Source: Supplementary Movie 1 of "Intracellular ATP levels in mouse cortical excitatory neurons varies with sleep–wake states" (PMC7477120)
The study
The authors record intracellular ATP in cortical excitatory neurons of living mice with a genetically encoded sensor, using fiber photometry and wide-field imaging, while EEG and EMG track sleep and wakefulness. They ask whether neuronal energy status is held constant.

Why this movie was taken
It is a representative wide-field recording of the cortical surface of one head-fixed Thy1-ATeam mouse as it passes from REM sleep to the wake state. Pyramidal neurons express the FRET sensor ATeam; the signal is the yellow/cyan fluorescence ratio, which rises with ATP. It is shown in false colour without a colour key; warmer, brighter colours presumably mean a higher ratio. Single panel, imaged through the exposed, sealed skull over both hemispheres. Methods give 1 frame per second and a field of about 12 x 9 mm; playback speed and the moment of transition are not marked. The scale bar is stated as 1 cm, which does not fit that field size. Orientation is not labelled.

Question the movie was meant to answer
Does the neuronal ATP signal change across this state transition, and if so, where and with what spatial pattern over the cortex?

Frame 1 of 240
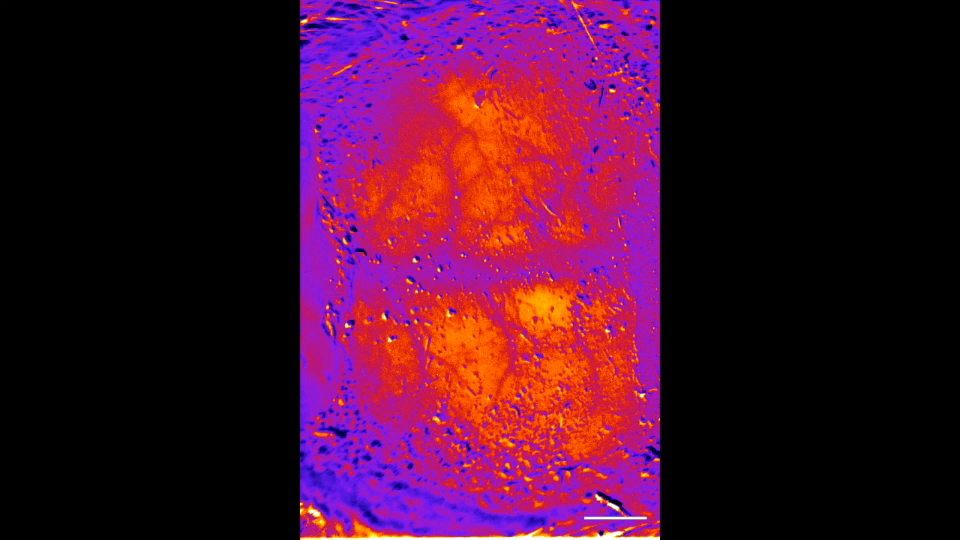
The dorsal cortex of a sleeping mouse is shown through intact skull, with ATeam reporting ATP inside its pyramidal neurons. The two hemispheres form separate high-ratio territories on either side of a low-ratio midline strip, where the superior sagittal sinus runs and few labelled neurons contribute. Darker branching lines are probably surface vessels, where haemoglobin absorbs the light. Surrounding skull and tissue give a low or mottled ratio that says little about neurons.

Neuronal ATP reflects a balance. Ion pumping after spikes and synaptic currents, mainly by the Na+/K+-ATPase, spends it, while glycolysis and mitochondrial respiration replace it, fed by blood flow and astrocytes. Other work shows that REM sleep combines wake-like cortical activity with a large rise in blood flow, whereas arousal resets neuromodulators such as noradrenaline. The REM-to-wake switch therefore tests whether supply keeps pace with demand everywhere.

The animal is presumably still in REM, although no EEG is shown. The ratio is already uneven, highest in a patch beside the midline of one hemisphere and in broad central areas of both. These differences cannot be read as absolute ATP, since expression, bone and blood also shape them, so this frame serves as the baseline for each region.

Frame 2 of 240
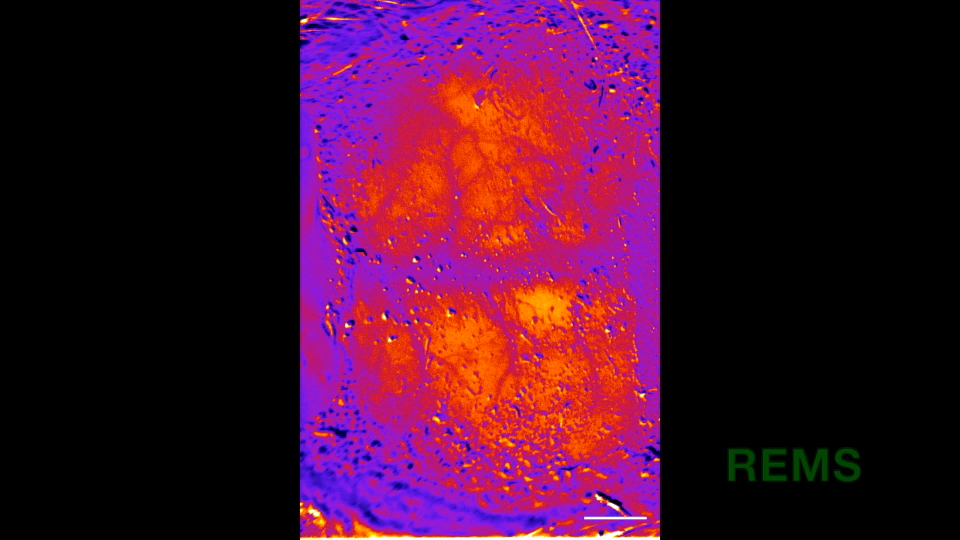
The pyramidal neurons are holding their ATP signal steady while the mouse is in REM sleep. A "REMS" label now fades in, so the authors' sleep scoring confirms the state that the first note could only presume, and the pattern seen there can be taken as a REM baseline. The ratio shows no clear regional change in either hemisphere, and the strong patch beside the midline and the broad central areas keep their extent.

Steady here means that ATP production and use roughly match over one frame, not that either is low. In other work, neurons turn over ATP quickly, and phosphocreatine, through creatine kinase, buffers brief mismatches, so a visible shift would probably need an imbalance lasting several seconds or more. One frame step is too short to exclude a slow drift during REM. The label's appearance also need not mark REM onset, since the animal may have entered REM before the clip began.

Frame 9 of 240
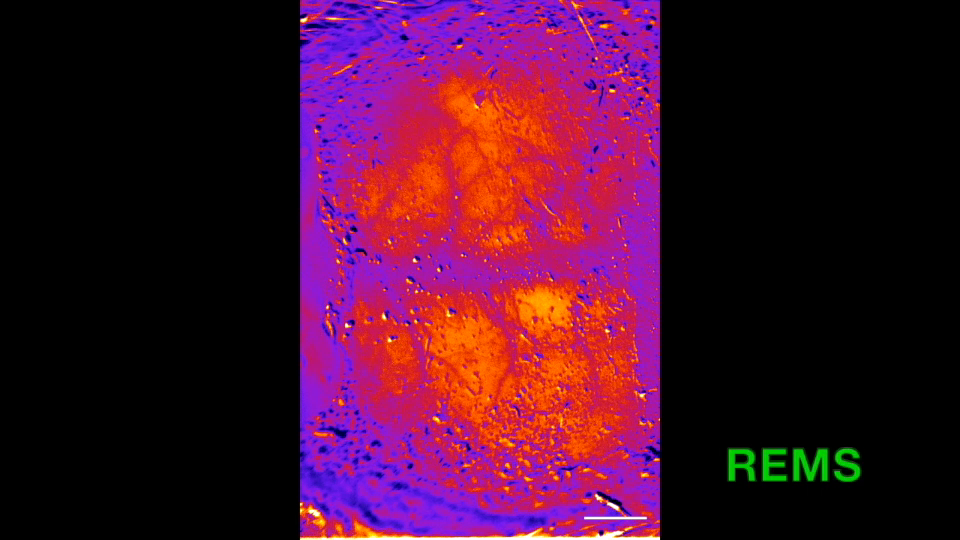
The pyramidal neurons keep their ATP signal close to the REM baseline across these seven frame steps. The strong patch beside the midline and the central territories of both hemispheres hold their extent and rank order, and no wave or local dip crosses the cortex. Any small differences are no larger than the variation between neighbouring frames.

If each movie frame is one recorded second, which is not certain, this span is about seven seconds. That would be long enough for a large imbalance between ATP supply and use to begin to outlast the phosphocreatine buffer, so the flat signal modestly strengthens the reading that the two nearly match here. It does not show whether turnover is high or low, and a drift over a minute or more would still be missed. The dark vessel tracks also look unchanged, giving no sign of a large shift in blood volume that could distort the ratio.

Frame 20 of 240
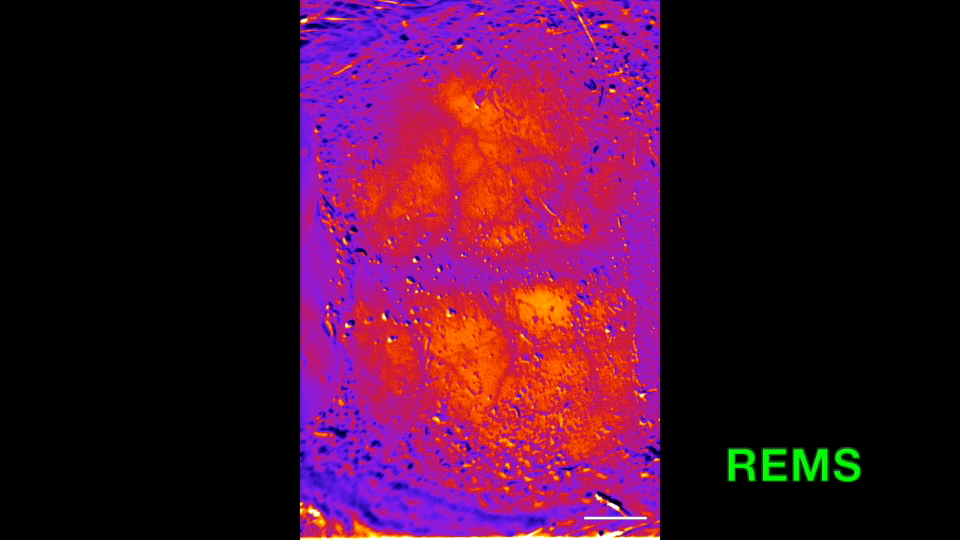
The pyramidal neurons are losing ATP signal while REM sleep continues. The ratio falls steadily in both hemispheres, fastest in the first half of the interval and more slowly toward its end, and the area of high ratio in the central territories shrinks clearly. The fall is many times larger than the frame-to-frame variation once each hemisphere is averaged, so this is a real decline of the signal and not flicker. It starts in both hemispheres together and reaches the patch beside the midline as well, which stays highest. No front travels across the cortex, which fits a shared, brain-wide influence better than a local burst of activity.

If the signal is ATP, use is outpacing production for roughly ten seconds, if one frame is one second, probably because REM keeps ion pumping high while synthesis lags. Rising blood volume is a strong alternative, since haemoglobin absorbs cyan and yellow light unequally. In other work on head-fixed mice, cortical arterioles dilate slowly over tens of seconds in REM (PMC7758068). Diffuse capillary filling would not show as wider vessel tracks here.

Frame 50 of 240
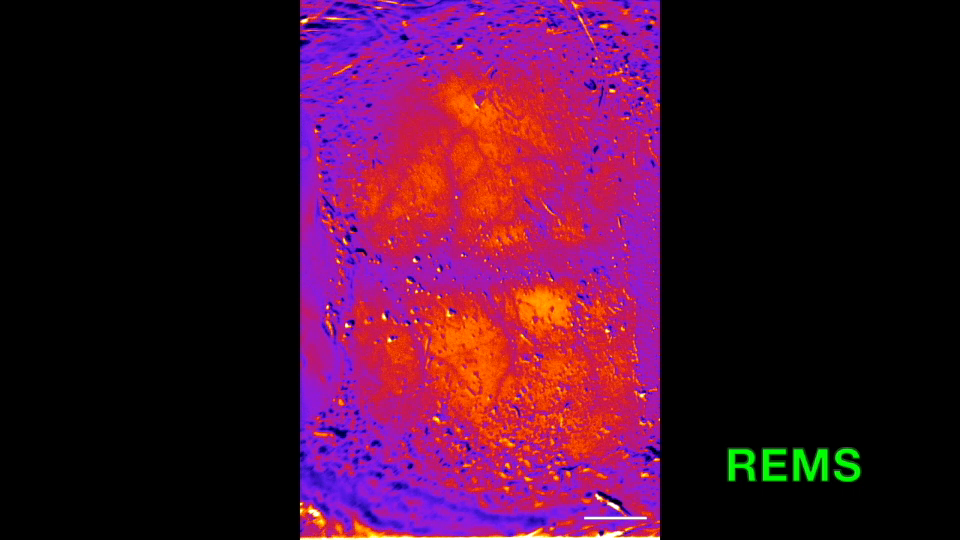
The pyramidal neurons keep their ATP signal at the lowered level while REM sleep continues, and it sinks only very slightly further. The loss over these thirty frame steps is a small fraction of the preceding fall in most of the cortex. It is clearest in the patch beside the midline, which still stays highest. Both hemispheres behave alike and no front appears, so a shared influence still fits best.

If one frame is one second, half a minute of uncorrected imbalance at cortical turnover rates would probably cause a far larger fall. Production must therefore nearly equal use again, probably around a lower ATP level, where rising ADP stimulates mitochondrial respiration. A slow rise in capillary blood volume remains an alternative, since the ratio alone cannot exclude it and the visible vessel tracks are unchanged.

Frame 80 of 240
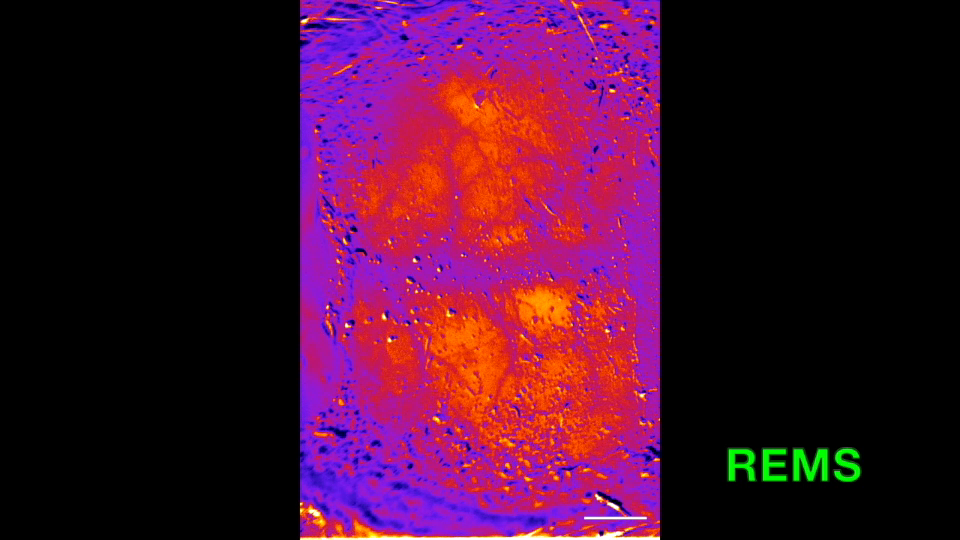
The pyramidal neurons hold their ATP signal at the low REM level, without a further net loss. The ratio lifts briefly in both hemispheres in the first ten frames of the interval, by about half of the early-REM fall, then slips back to where it began. At the end the cortex away from the midline patch is marginally lower and the end containing the patch is marginally higher, so the two nearly cancel. The regional order is unchanged and no front spreads.

A floor with a short bilateral lift suggests that supply and use are balanced around the lower level and can move apart for a few seconds together across the cortex. A brief arousal-like change in blood volume could do the same, and no EEG is shown to tell which. Steady bleaching of the sensor's yellow fluorophore would give a continued one-way fall, which is not seen here. Mild acidification dimming that fluorophore could still hold the ratio low.

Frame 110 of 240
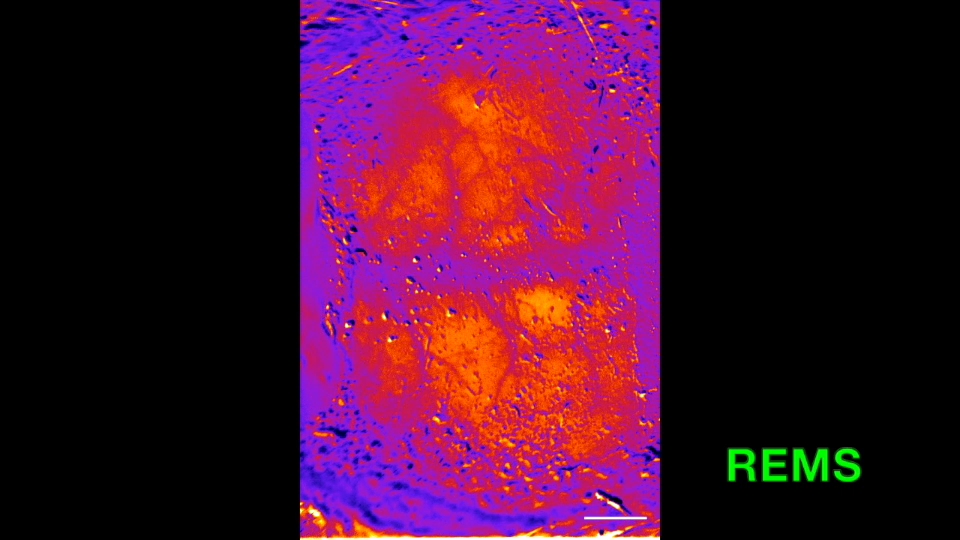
The pyramidal neurons regain a small part of their ATP signal, although the mouse is still scored as in REM sleep. The ratio jumps briefly in both hemispheres about halfway through, drops back within a few frames, and then climbs again, so that both hemispheres end somewhat higher than they began. The gain is largest at the end of the cortex away from the strong midline patch and is present in the lateral part of the opposite hemisphere too. The patch itself ends where it started.

The low REM level is therefore not a fixed floor but wavers over seconds to tens of seconds, if one frame is one second. Synthesis probably overtakes use for short periods, as respiration and REM blood flow adjust to pumping. Brief swings in blood volume could also produce shared jumps of this kind. A partial rise argues against steady bleaching as the main cause of the earlier decline.

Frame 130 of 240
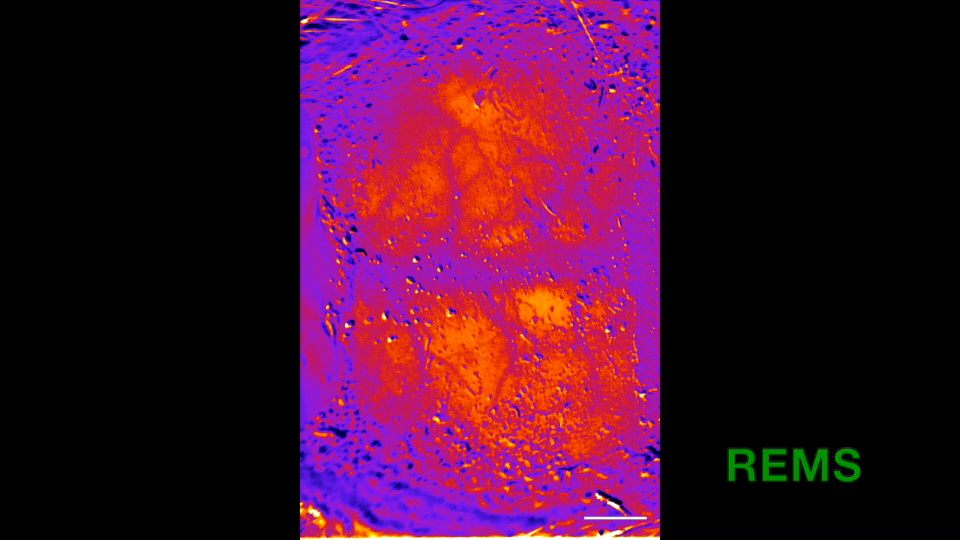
The pyramidal neurons slide back to their low ATP signal as scored REM sleep nears its end. The ratio declines gradually over the whole interval in both hemispheres, undoing the small gain of the last note. The loss is concentrated at the end of the cortex containing the strong midline patch, including the patch itself, and is slight or absent at the opposite end and laterally. The "REMS" label is fading but no wake label has appeared, so the transition is close, though an edited fade cannot time arousal to the second.

There is thus no ATP rise anticipating waking so far. The loss in one part of each cortex, matched across the midline, suggests that some areas still spend slightly more than they make. In other work, retrosplenial and visual cortex are relatively most active in REM and motor cortex least (PMC9653484). This could explain a division along the cortex, but orientation is not labelled, so the match is a guess. Regional differences in late-REM blood volume would look the same.

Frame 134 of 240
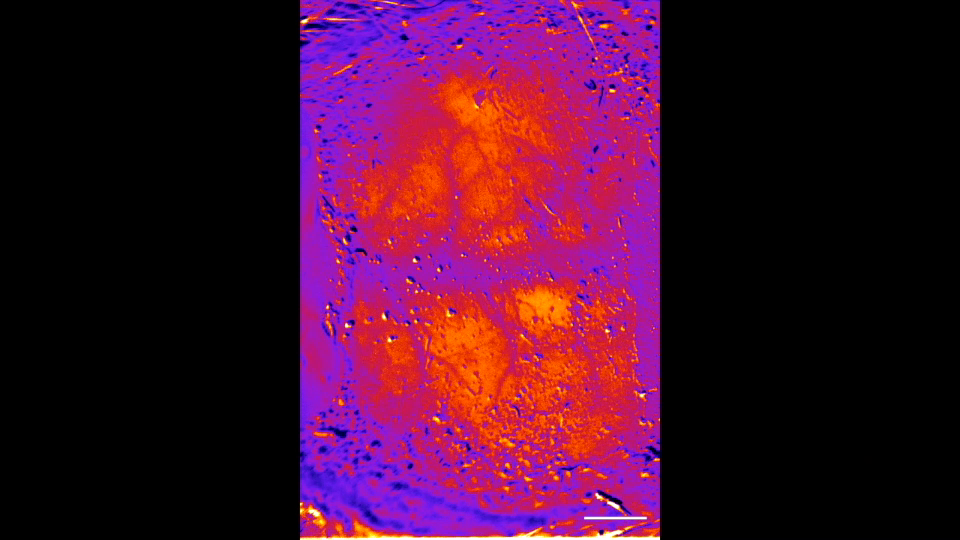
The pyramidal neurons stop losing ATP signal, and the first slight recovery appears as the "REMS" label disappears. The gain is small but exceeds the frame-to-frame variation of the hemispheric averages. It is seen mainly in the lateral cortex and the parts away from the strong midline patch, in both hemispheres, while the patch itself has not moved from its late-REM level. No wake label has appeared yet, so the brain state is unmarked here and the animal may be late in REM or already arousing.

If arousal has begun, its first seconds bring no abrupt change but the start of one. A change in blood flow or neuromodulators, or an easing of pumping, could each begin it. In other work, cortical arterioles dilated in REM constrict to baseline within a few seconds of waking (PMC7758068), so blood volume alone could start a rise this soon. Four frames cannot separate ATP from blood volume or pH.

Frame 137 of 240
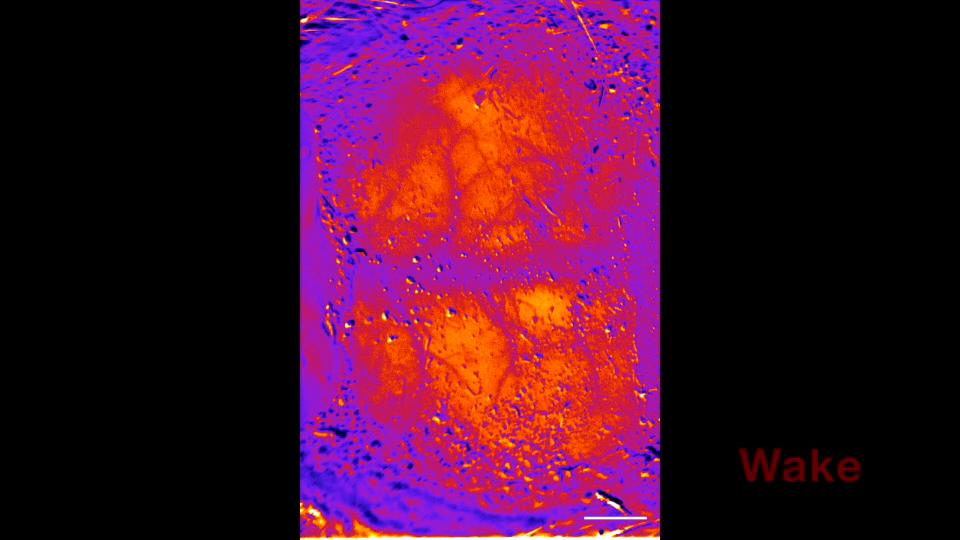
The pyramidal neurons are now regaining ATP signal quickly as the mouse is scored awake. In three frame steps the ratio rises in both hemispheres by slightly more than the early-REM fall, far beyond frame-to-frame variation, and the rise is already under way when the "Wake" label first shows. It is not uniform. The central and lateral territories away from the strong midline patch lead in both hemispheres, while the patch and the cortex at its end have gained a much smaller share.

Synthesis may be starting to exceed use. In other work, silencing raphe serotonergic neurons reduces the cortical neuronal ATP increase on waking from REM, and these neurons drive astrocyte lactate supply (PMC9881222). Noradrenaline neurons, silent in REM, may add to this. Blood is a strong rival explanation, since the large REM blood volume reverses within seconds of waking (PMC7758068), and less haemoglobin could shift the ratio equally fast. Bleaching cannot produce a rise, so it cannot be the main cause of the REM decline.

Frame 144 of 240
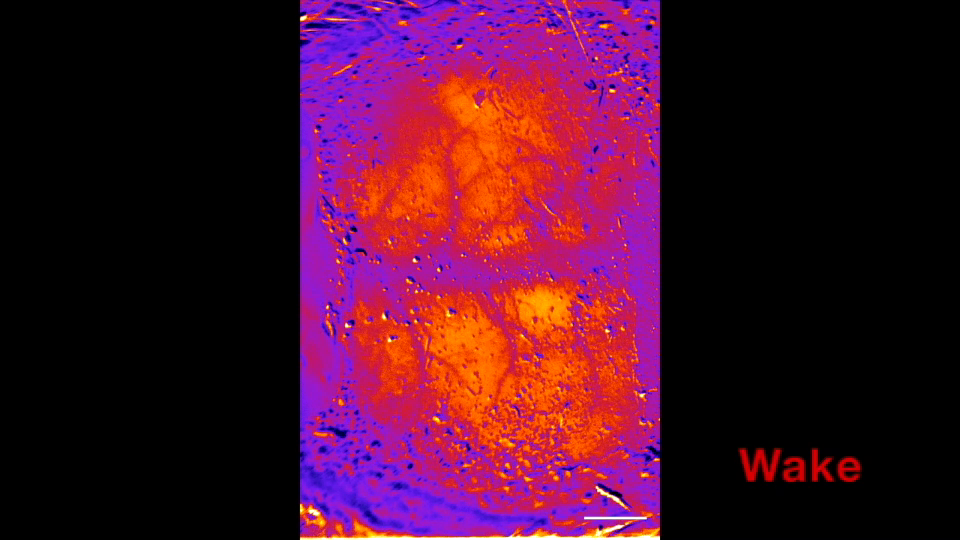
The pyramidal neurons go on regaining ATP signal in the first seconds of scored wakefulness. Both hemispheres rise further, and the cortex that lagged now catches up. The patch beside the midline climbs most steeply, and the cortex at its end of both hemispheres passes the midpoint of its recovery several frames after the central and lateral territories did. The recovery therefore runs in a graded order along the cortex, matched on the two sides, over about six frames.

Hair-like streaks at the field edge begin to jump as the rise continues, so the mouse is probably moving fur or whiskers, which supports real arousal. The cortex itself stays in register, so movement does not explain the rise. If one frame is one second, the delay is far too slow for spikes to carry but suits spreading change in blood flow, or regions whose pumping load eases at different times. Matching order on the two sides favours a systemic or neuromodulatory trigger met by regional differences in response.

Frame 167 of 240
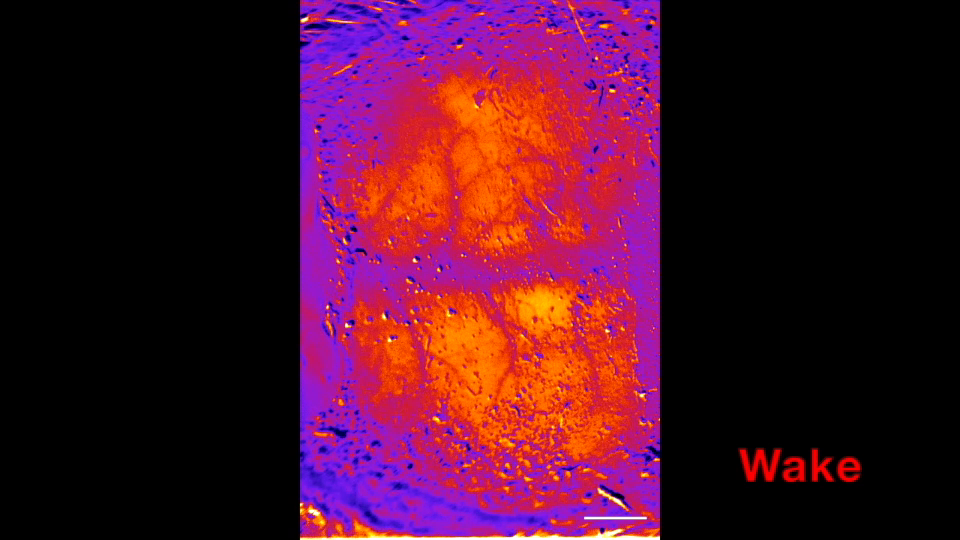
The pyramidal neurons complete most of their ATP recovery and then level off. The ratio keeps climbing in both hemispheres for the first third of this interval, slows, and is nearly flat by its end. The strong midline patch gains most, but the opposite hemisphere rises clearly too, and the area of high ratio there is now more than twice its late-REM extent. The level reached is above that at the start of the clip, not merely back to it.

If one frame is one second, the whole recovery takes about twenty seconds, with a fast first step followed by a slower approach. Synthesis probably exceeded use until rising ATP and falling ADP eased the drive on respiration, which would bring a new, higher balance point. The fast step could include blood leaving the cortex on waking, and the slower part is harder to assign. The vessel tracks rise along with the tissue between them and keep their visible width, which is a weak test because skull blurs small arterioles.

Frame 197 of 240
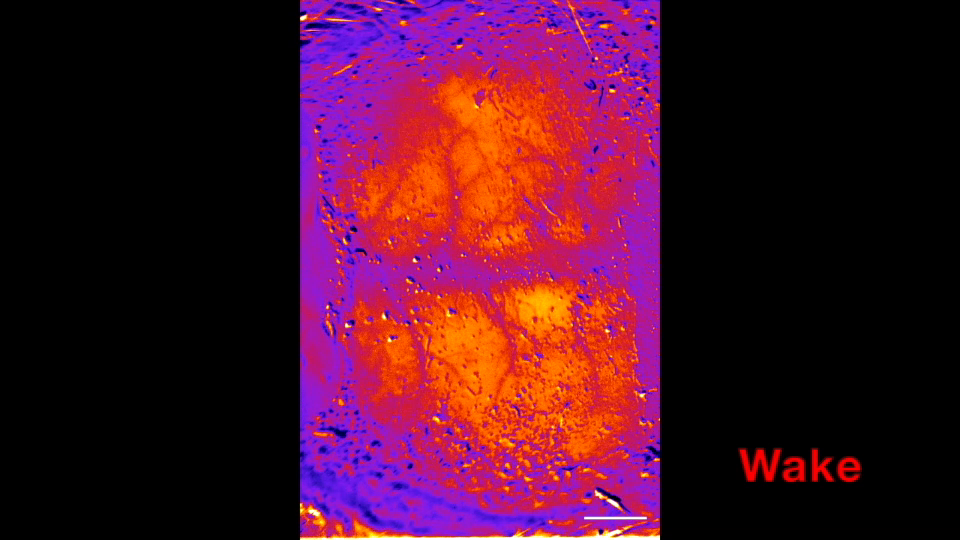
The pyramidal neurons hold the ATP signal they had regained, as the mouse stays scored awake. Both hemispheres keep their high level with at most a marginal further gain, and the strong midline patch remains highest. The ratio wavers over a few frames by a small fraction of the wake rise, in both hemispheres together, and no front spreads.

The recovery has thus become a plateau. Synthesis and use probably match again, since rising ATP and falling ADP would ease the drive on respiration. The small shared waverings come with continued movement of hair at the field edge, so they may reflect brief changes in alertness, blood volume or optics; the frames do not say which. Blood volume settling after REM would also level the signal, and the unchanged vessel tracks cannot exclude it.

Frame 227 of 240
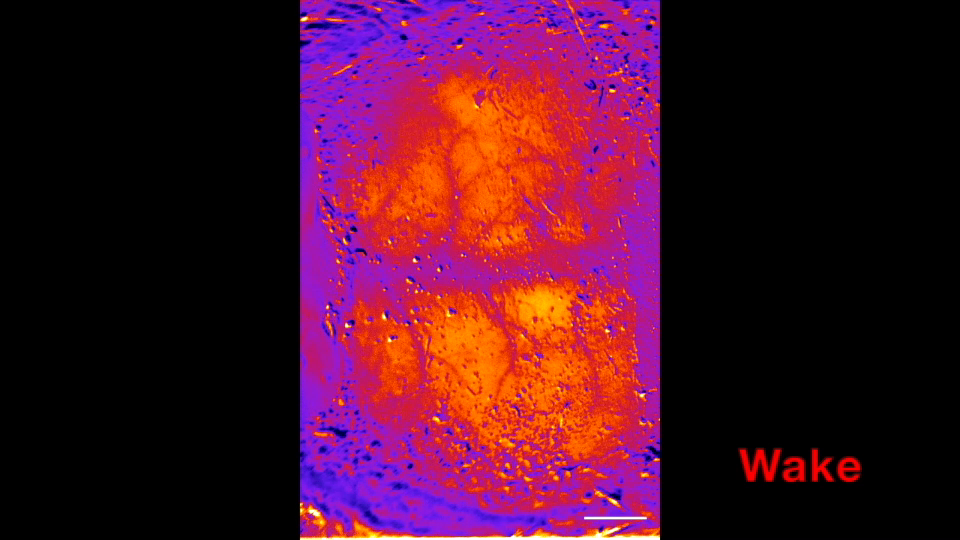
The pyramidal neurons hold their ATP signal at the wake plateau, with no lasting change in either hemisphere. A brief bilateral lift about a third of the way through fades within several frames, and the patch and the territories of both hemispheres end close to where they began.

If each frame is one second, this half-minute supports a near balance between synthesis and use rather than a slow recovery still under way. The hair-like streaks near the edge of the field shift, disappear and return while the cortical vessels stay put, so the mouse is probably moving its fur or whiskers. The short lift comes at a time of such movement, so it may be a small arousal or blood-volume response. The added sensory and motor activity does not visibly drain ATP, probably because respiration and glycolysis rise with demand. The steady ratio does not reveal turnover, and offsetting blood-volume or pH effects remain possible.

